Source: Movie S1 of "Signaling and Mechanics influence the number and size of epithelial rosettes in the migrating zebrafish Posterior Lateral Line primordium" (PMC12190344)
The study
The authors film the posterior lateral line primordium, a group of about 140 cells that migrates under the skin from near the ear towards the tail tip, in living zebrafish embryos. They alter chemokine (cxcl12a) signalling or Src kinase activity and compare cell movement and epithelial rosettes, clusters of cells recognised by their apical constrictions. They also build computer models.

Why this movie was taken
It is the wildtype control for embryos with heat-shock-induced cxcl12a. Top: cell membranes (cldnb:lyn-egfp), coloured by intensity, warm = brighter. Middle: nuclei (cxcr4b:h2a-mcherry), grey. Bottom: merge, membranes green, nuclei magenta. Spinning disk confocal, 40x, one frame every 5 min; printed clock (read as h:min) 00:00 to 03:25. The stage was shifted by hand and images stitched, which probably explains the black areas. Scale bar length, exact age and whether this control was heat-shocked are not stated.

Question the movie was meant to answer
How do the primordium, its cells and its apical constrictions behave over time in an unmanipulated embryo?

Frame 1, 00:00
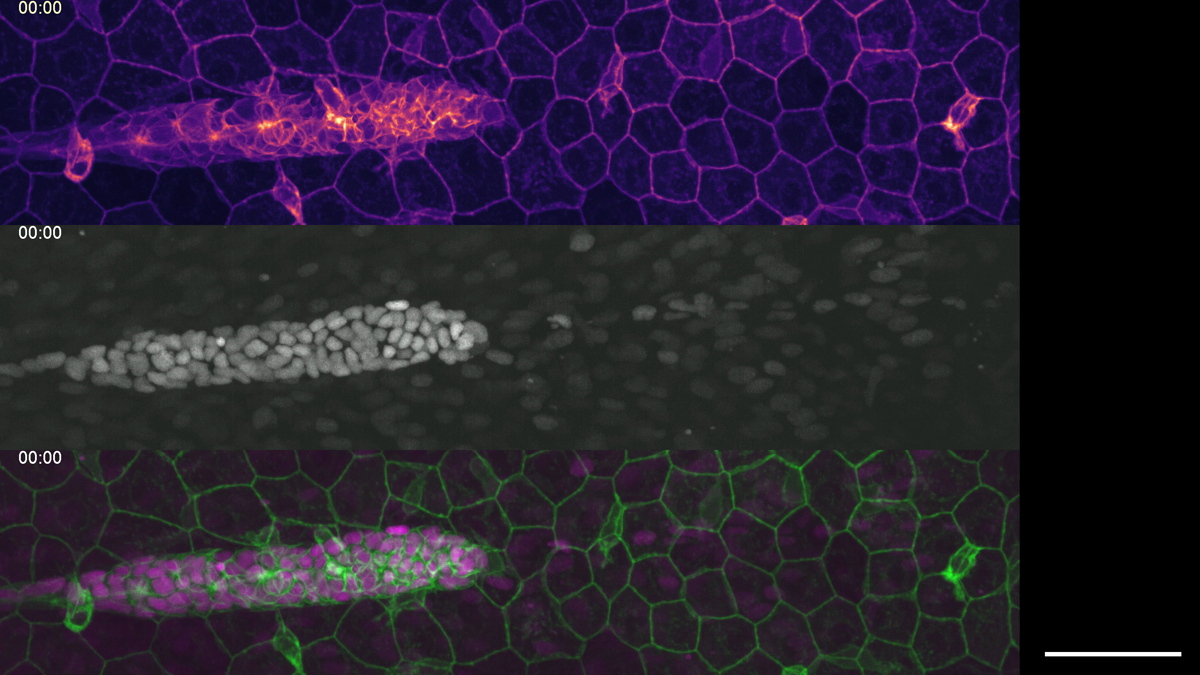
The posterior lateral line primordium is a cohesive epithelial group that travels beneath the skin toward the tail, building the organs it will leave behind. Other work shows that it follows a stripe of Cxcl12a: Cxcr4b drives migration, while rear cells expressing the scavenger receptor Ackr3b (Cxcr7b) remove chemokine, so the group generates its own gradient. Wnt activity keeps the front progenitor-like, and Fgf signalling drives cells farther back to constrict apically into rosettes, the precursors of deposited neuromasts. This control provides the normal pattern of migration and constriction against which induced cxcl12a can be judged.

Here the primordium is compact and elongated, its packed nuclei marked strongly by the cxcr4b reporter, with only faint nuclei in surrounding tissue. Membranes converge on several bright foci along its midline, probably the apical centres of rosettes at different stages of assembly. The brightest is uncertain, because an overlying skin cell may contribute to it. Leading cells instead form a dense membrane mesh without an equally clear centre. Behind the group, a thin file of nuclei remains connected, probably trailing or interneuromast cells. Large polygonal skin cells cover the route ahead. A single frame establishes this organisation, but not yet movement.

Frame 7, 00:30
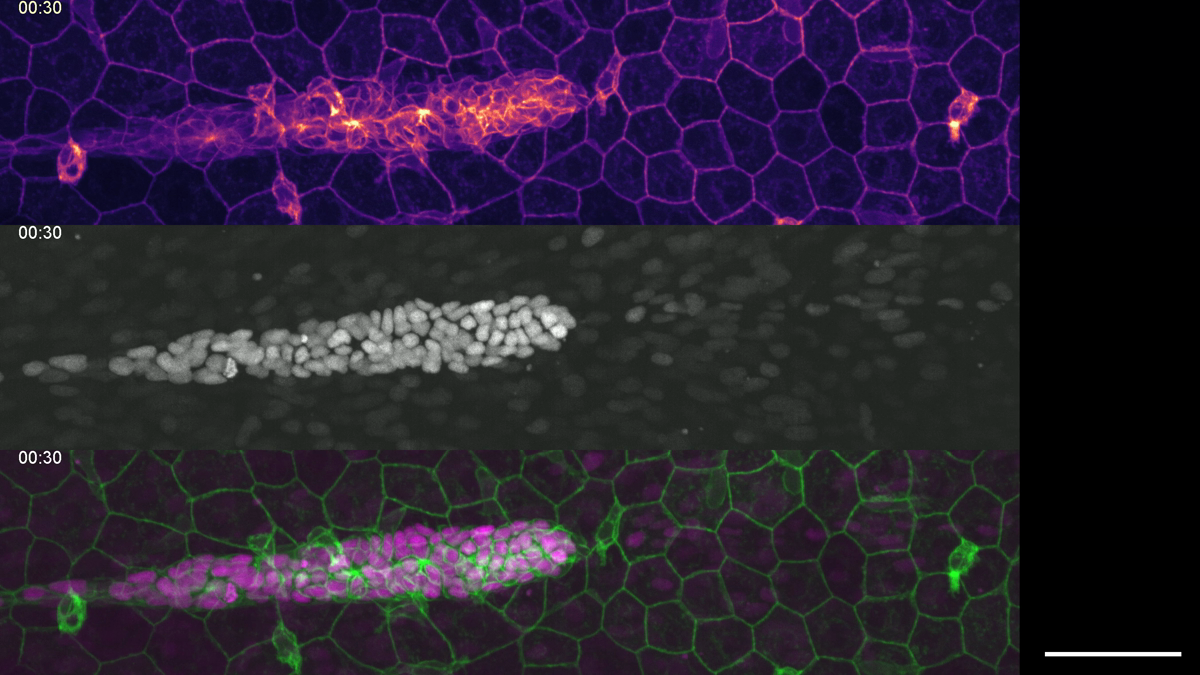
The primordium is migrating tailward as a cohesive group, its front advancing about two-thirds of the scale bar in 30 min while the overlying skin cells hardly move. This fits cells continually pulling toward Cxcl12a, although the chemokine itself is not visible. The apical foci travel with the cells, so constriction is maintained during migration. The brightest patch proves to be two structures: a spot that stays with the overlying skin cell, and a primordium focus that moves out from beneath it.

The rear covers less ground than the front, its last focus moving only about half a scale bar. The body has therefore lengthened, and gaps now separate nuclei in the trailing file. Rear cells probably have weaker forward drive, but no neuromast has detached.

Cells also divide on the move: mid-body chromatin condenses, aligns as a plate, then splits into two parallel plates, without halting the group. Another condensed nucleus now lies near the rear.

Death probably occurs too. A faint nucleus of the surrounding tissue just ahead of the front breaks into small dots by 00:10 and is lost from view as the front arrives, while a small, dense nuclear body, possibly an old apoptotic remnant, is carried along with the mid-body cells.

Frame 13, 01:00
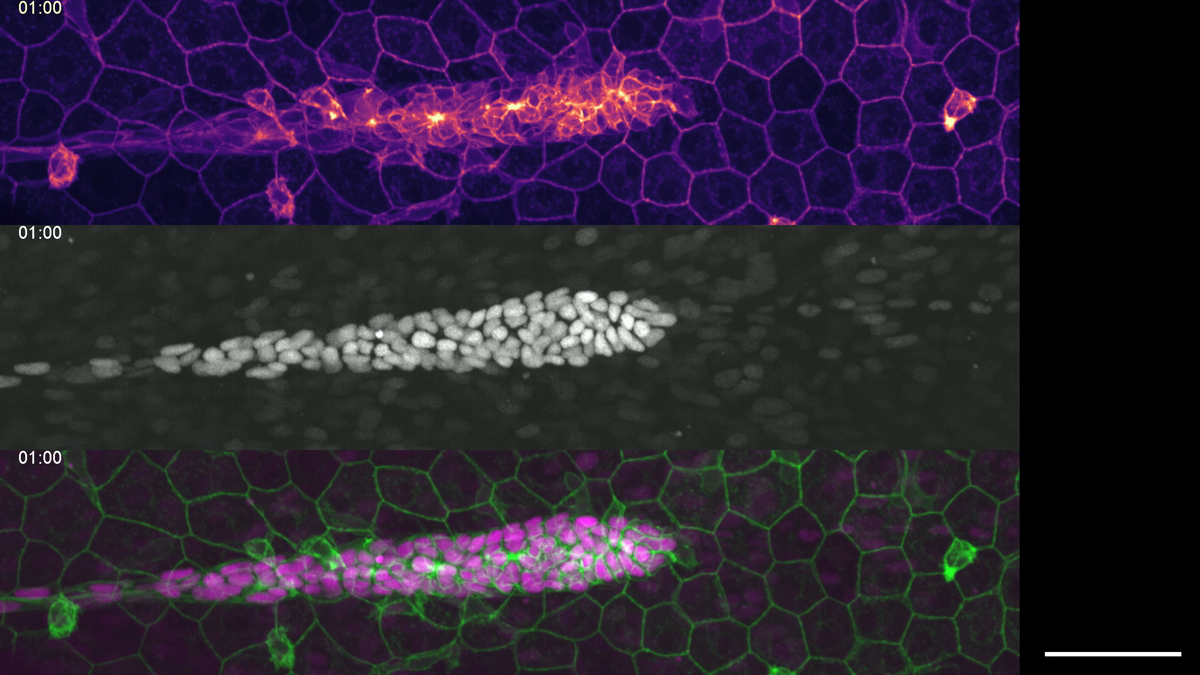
The leading region is building a new rosette while the primordium keeps migrating. Its formerly diffuse membrane mesh gathers into a bright apical focus a few cell diameters behind the tip, strongest late in the interval, and elongated nuclei fan out around it. Cells are probably constricting their apices there as they leave the progenitor-like state under Fgf signalling, though neither pathway is labelled. It may still be maturing, since a second bright patch lies close behind.

The front holds its earlier pace, covering about 0.7 scale bar, and the two established mid-body foci nearly match it. The rearmost focus moves only about half as far, so the gap ahead of it widens and the rear narrows as its nuclei spread along the path. This strengthens the case for a slowing rear rosette approaching deposition, but it is still moving and attached.

The condensed rear nucleus forms a plate and separates within about 10 min, adding cells without interrupting migration.

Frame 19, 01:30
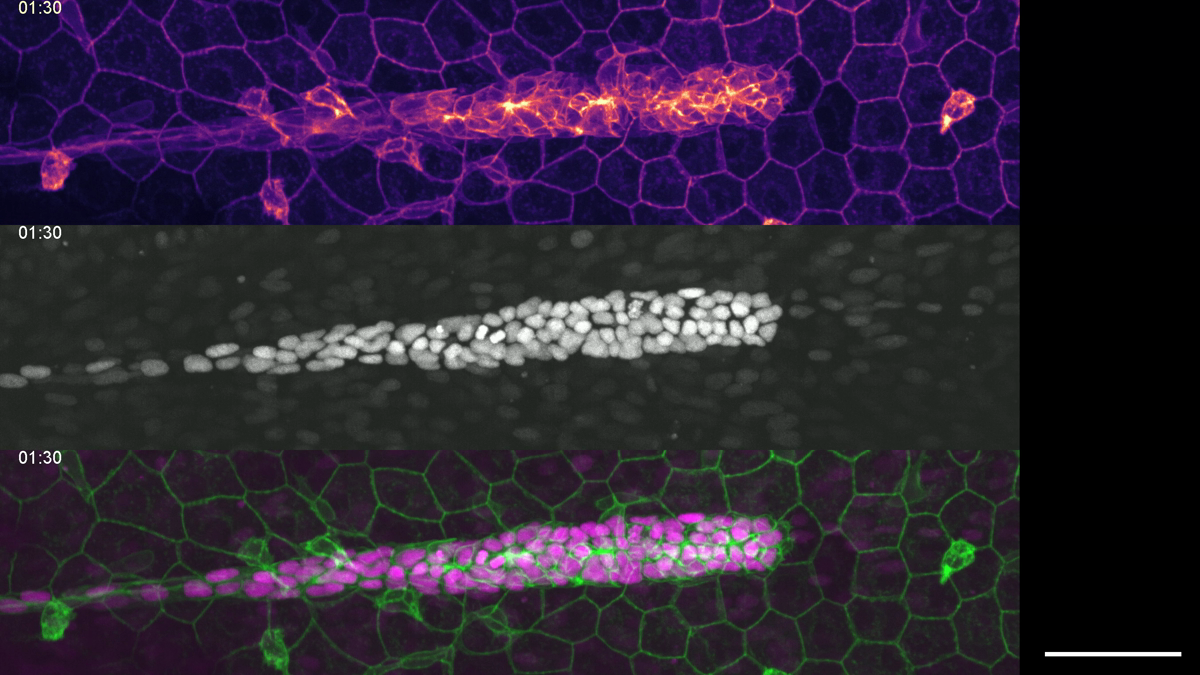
The primordium is elongating as it migrates because its front outpaces its back. The leading edge covers nearly 0.8 scale bar and the newest, most forward apical focus keeps up, but the mid-body foci cover only about 0.55-0.65, so the gap behind the young focus widens. The faint rearmost focus, passing beneath bright skin cells, covers only about 0.4. It now trails the next focus by about one scale bar, twice the distance at the start, and the trailing file lengthens. This strengthens the case for a rear rosette slowing toward deposition, although nothing has detached.

The pointed tip becomes blunt, with several nuclei now abreast at the front. Flanking cells have probably caught up with the former tip cell, suggesting that leading forward drive is shared.

A cell beside a mid-body apical focus condenses its chromatin, separates it within about 15 min and leaves two compact daughters. The focus persists throughout, so its apical constriction tolerates a neighbouring division. Chromatin in a more forward nucleus is now speckled, probably entering mitosis.

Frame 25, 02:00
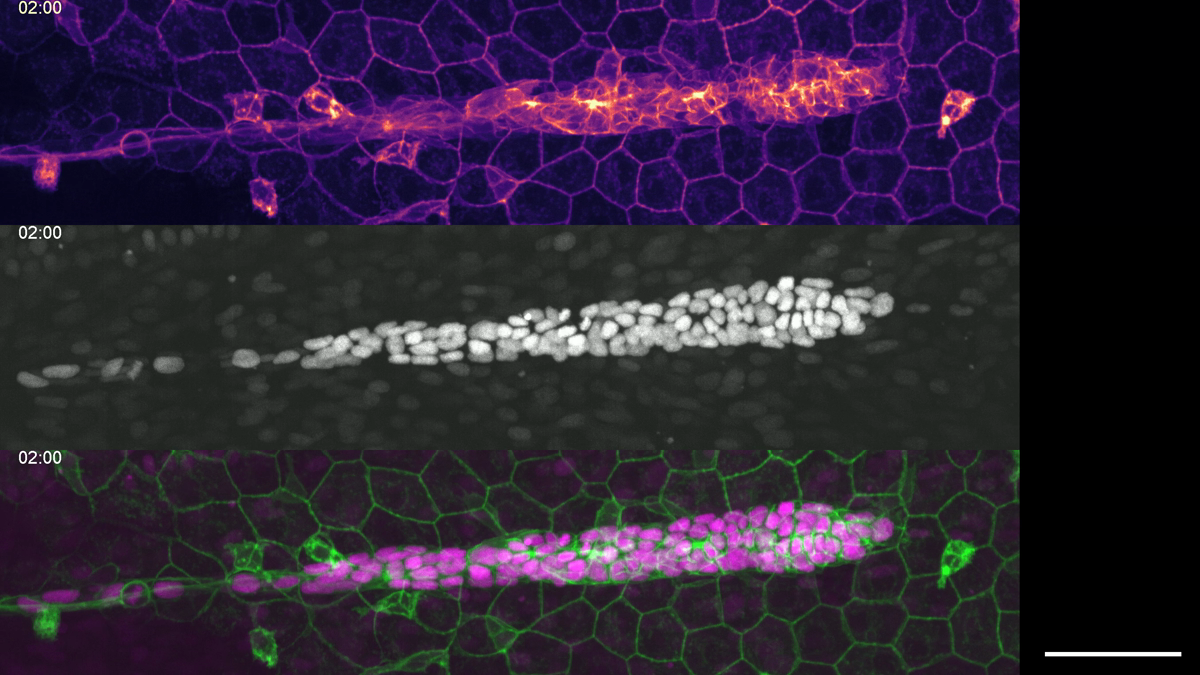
The primordium keeps lengthening as it migrates: its front covers about 0.8 scale bar, the mid-body foci about 0.6-0.7, and the rear of the compact body only about 0.4. The rear cells probably still pull, but more weakly, and cell-cell adhesion draws them along. Behind them a wider gap opens in the trailing file, whose older cells barely advance. The faint rear focus, followed since the start, emerges from beneath a bright skin cell having covered about 0.55, so the rear rosette is intact and still moving; no neuromast has detached.

The mid-body foci persist, whereas the most forward centre fades into a diffuse mesh after about 01:45, so constriction there is not yet stable. The front tapers from blunt to a single leading cell, supporting an exchangeable tip.

The speckled forward nucleus was in mitosis: its chromatin separates into two sets by 01:40, leaving daughters that blend with their neighbours. A mid-body cell forms a chromatin plate by about 01:45 and separates it by 02:00. A trailing-file cell also rounds up, its chromatin apparently split, so division continues from the leading region to the trailing file.

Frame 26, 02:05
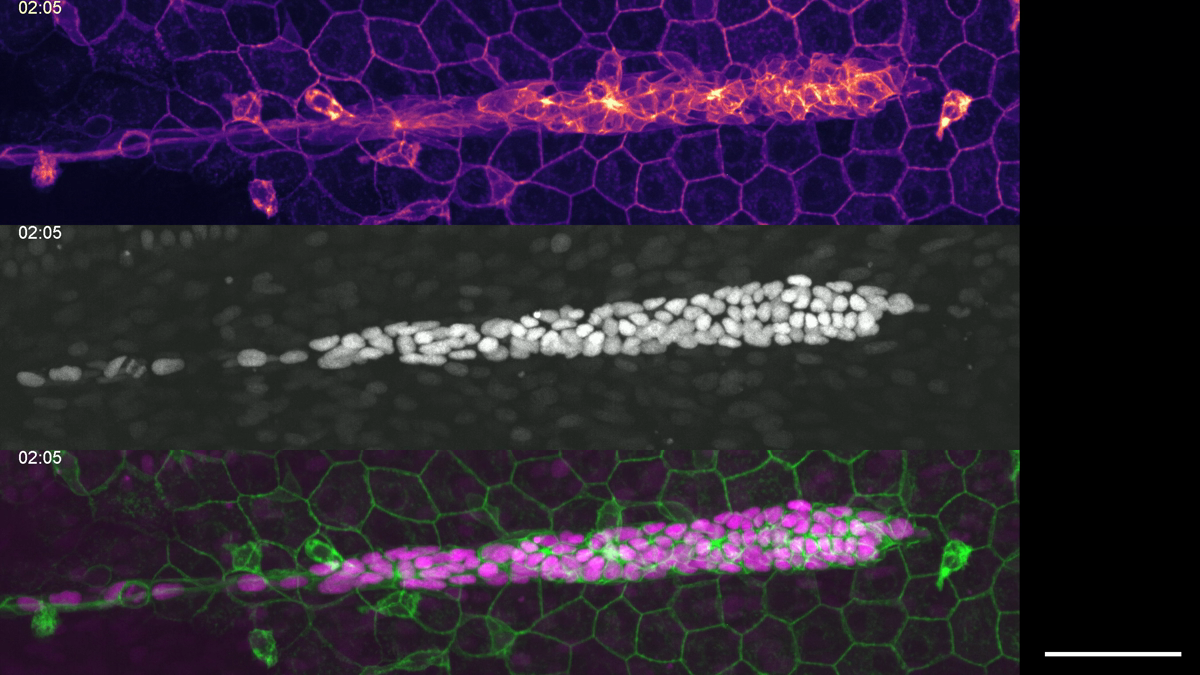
The primordium keeps pulling itself tailward, and the speed difference along it is visible even over 5 min. The tip cell moves about 0.15 scale bar and the three established foci about 0.1-0.12, while the rear cluster manages only about 0.07-0.08. The faint rear focus moves with that cluster past stationary skin cells, which supports its being a true apical centre of the primordium. The rear is still attached, so it is being stretched, not yet deposited.

The single leading cell draws slightly farther ahead of its neighbours, and thin membrane extends in front of the group, probably a protrusion seeking traction, although a skin-cell border lies close by. Chemokine sensing and Src activity could both drive this, but neither is visible.

The leading mesh has not regained a single apical focus. In the trailing file, the rounded cell keeps its round outline with narrow chromatin bands, so its division appears unfinished.

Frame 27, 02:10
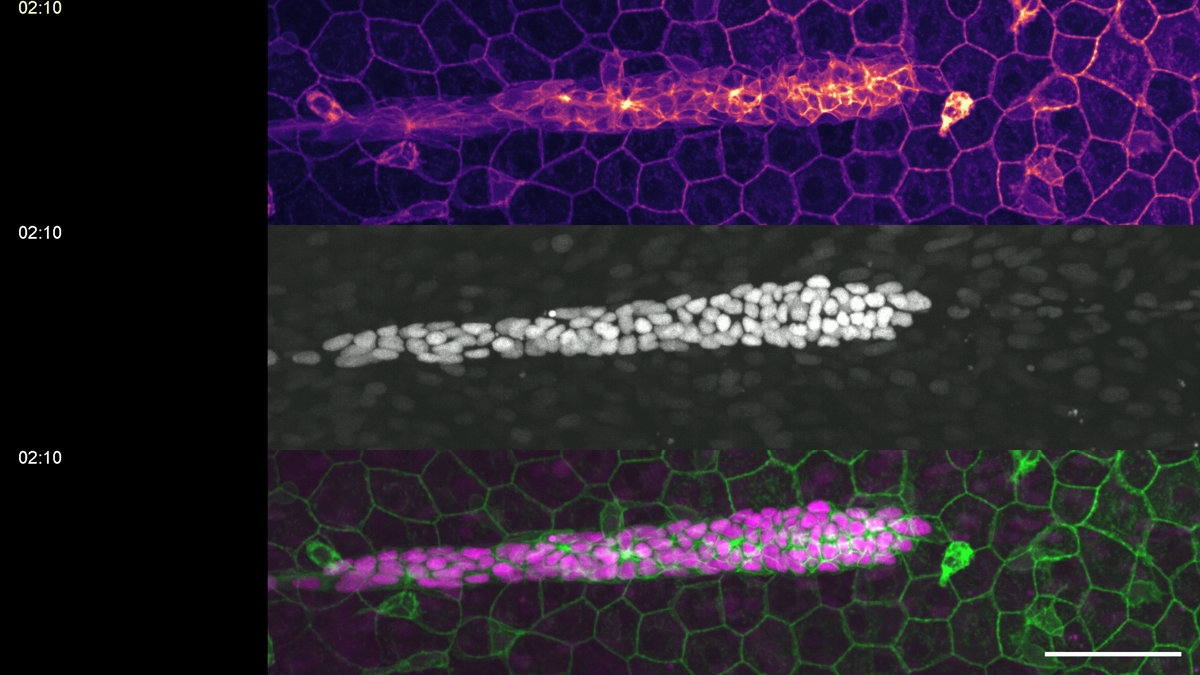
The primordium continues tailward, but its flank now closes on the tip. The leading nucleus elongates along the path and gains about 0.12 scale bar, while nuclei beside and behind it draw closer, leaving a less isolated leader. This again favours forward drive shared among front cells. The thin membrane ahead of the group advances with the leader rather than staying with the skin borders, so it is more likely a protrusion of the primordium.

The established foci advance about 0.11-0.15 scale bar, against about 0.07 for the faint rear focus, so the body is still stretching and remains joined to its trailing file. The leading mesh shows several bright junctions but no single apical centre. Brightness also shifts toward the front after the field was moved, so this is not firm evidence of renewed constriction.

The newly visible path holds no strongly cxcr4b-labelled nuclei, so no comparable migrating group lies ahead. The dividing trailing cell is now outside the view.

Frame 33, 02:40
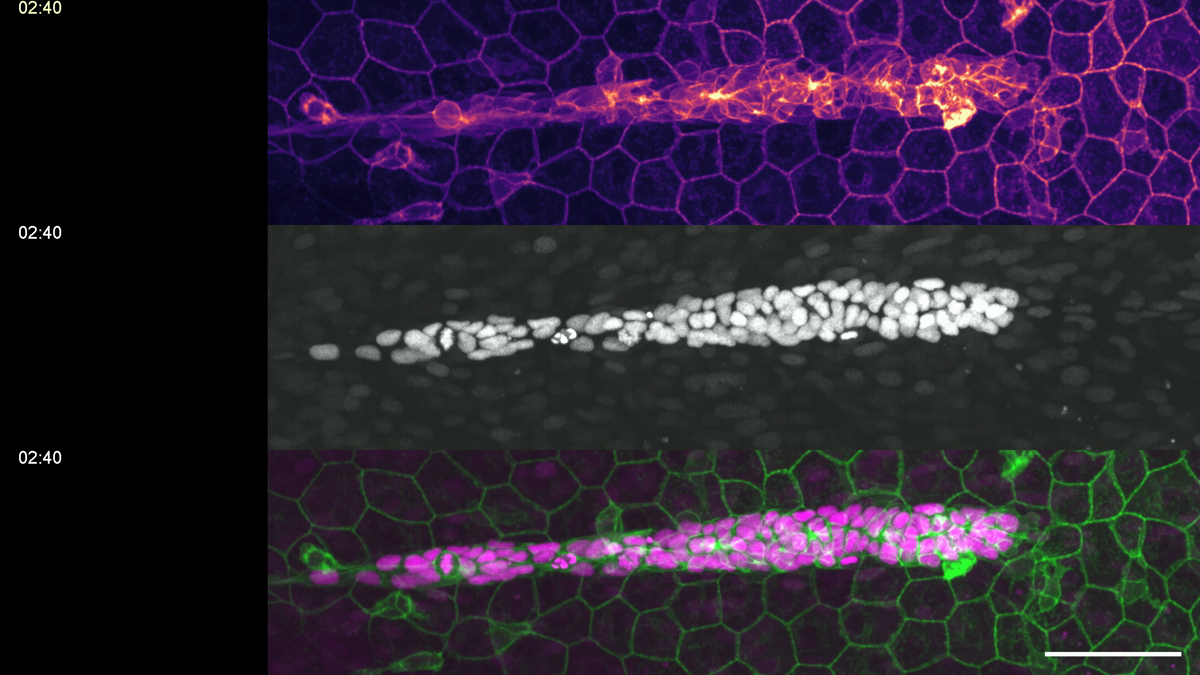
The rear cells are separating from the main body through a thinning neck, probably preparing for neuromast deposition. The tip and mid-body foci advance about 0.6-0.7 scale bar, but the rear cluster and its faint apical focus only about 0.4. Membranes and sparse nuclei still bridge the neck, so deposition is not complete.

At the front, which now moves slightly slower than before, part of the leading mesh resolves into a discrete apical focus. It lies only about half a scale bar ahead of the nearest mid-body focus, whereas the earlier forward focus had pulled about a full scale bar ahead. It is therefore probably a different centre, maturing from the second patch that trailed that focus. The brightest patch farther forward is less certain, because the group is passing a bright, stationary skin cell there.

A flank cell rounds up with speckled chromatin and has split it in two by 02:35, leaving compact daughters; another speckled nucleus fades without a clear plate. A rear-cluster cell also rounds up with a chromatin plate, so proliferation continues in slowing cells. In the neck, one nucleus becomes several compact bright bodies, probably apoptotic fragments, though abnormal mitosis is possible.

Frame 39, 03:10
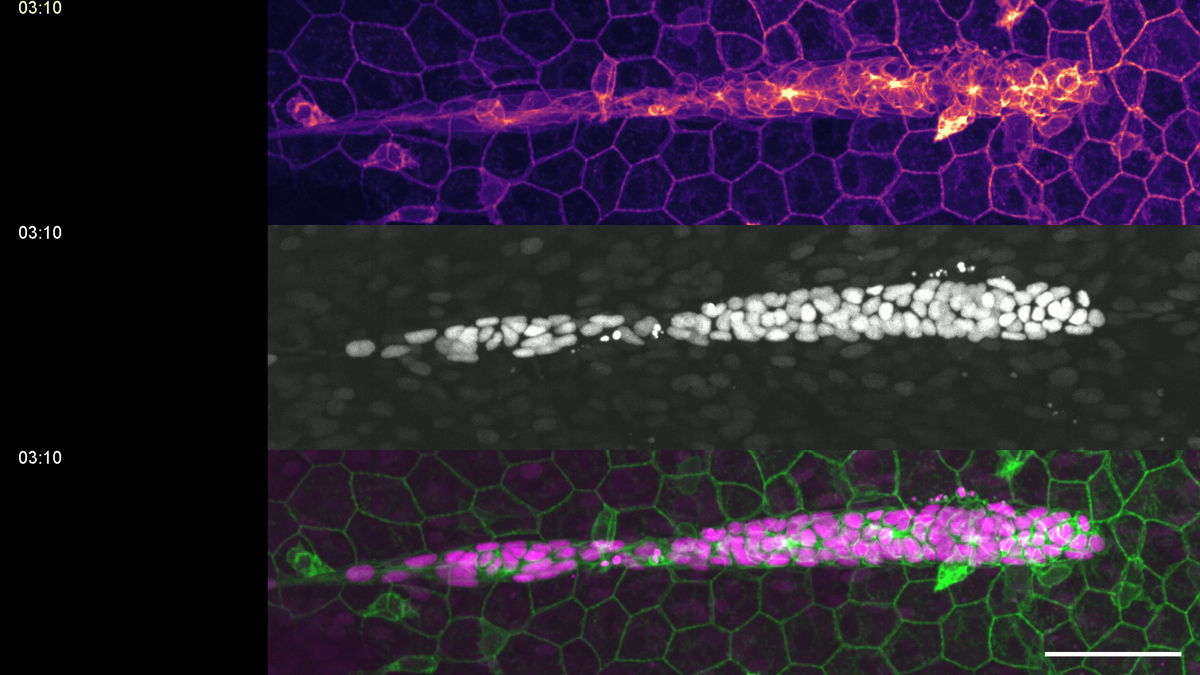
The primordium is still moving tailward while cells divide from its leading edge to its stretching neck. A tip cell condenses its chromatin, rounds up and splits it within about 15 min, yet the front covers about 0.65 scale bar. Neighbours probably maintain traction while that cell rounds. A mid-body cell also divides, its two chromatin sets apart by 03:00. In the neck, a cell condenses its chromatin and separates it by 02:55, close to the fragments there, so division and probable death occur together in the link.

The group is also losing cell material. Small bright bodies appear along a flank near the front from about 02:45-02:50, then stay in place as neighbouring nuclei move on. This is probably an apoptotic cell being shed, though its source is unclear. Scattering fragments persist in the neck, strengthening the earlier reading of cell death there.

The mid-body foci persist and the young rosette keeps a discrete apical centre, which brightens, so its constriction now looks more stable. Bright membrane ahead of it has moved beyond the stationary skin cell, so at least part belongs to the primordium. The rear cluster advances only about 0.3, lengthening the sparse neck; it is slowing toward likely deposition but remains connected.

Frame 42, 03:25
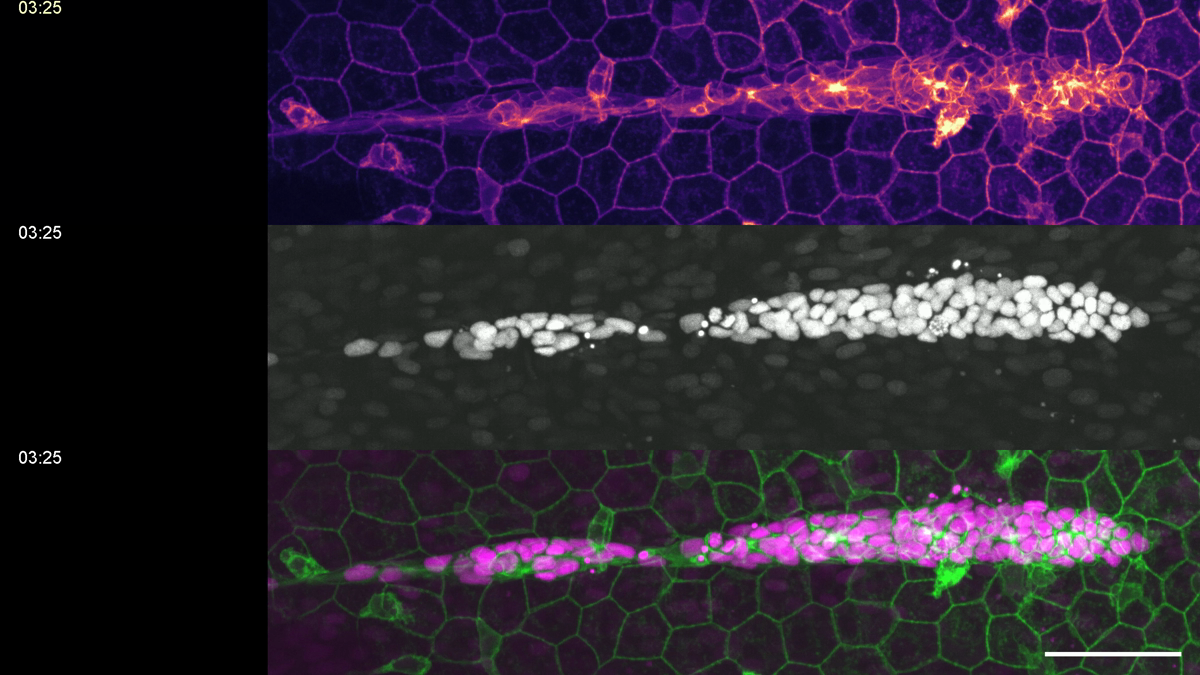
The rear cluster is close to becoming a separate neuromast: it advances only about 0.1-0.15 scale bar, while the tip and main foci cover about 0.3-0.35. A short nucleus-free gap opens in the neck by 03:25, and the rearmost trailing nuclei hardly move. Membranes still span the gap, so this looks like deposition in progress rather than complete separation. Weaker rear drive probably lets continued forward pull stretch this link.

Some compact bright bodies remain beside the slowing cluster, while others travel with the back of the main group, perhaps inside neighbours that engulfed them. The flank fragments stay put as the primordium passes, which supports shedding there.

At the back edge of the main group, just ahead of the gap, a cell forms a chromatin plate at 03:20 and separates it by 03:25, so division continues where the link is parting. Chromatin in a cell near a main focus farther forward becomes speckled at 03:25, probably entering mitosis, though no plate is seen. All three main foci persist, including the young rosette's, and a fainter fourth stays with the back of the main group. In this control, then, apical constrictions travel with the cells and persist through collective movement, nearby division and stretching at the rear.

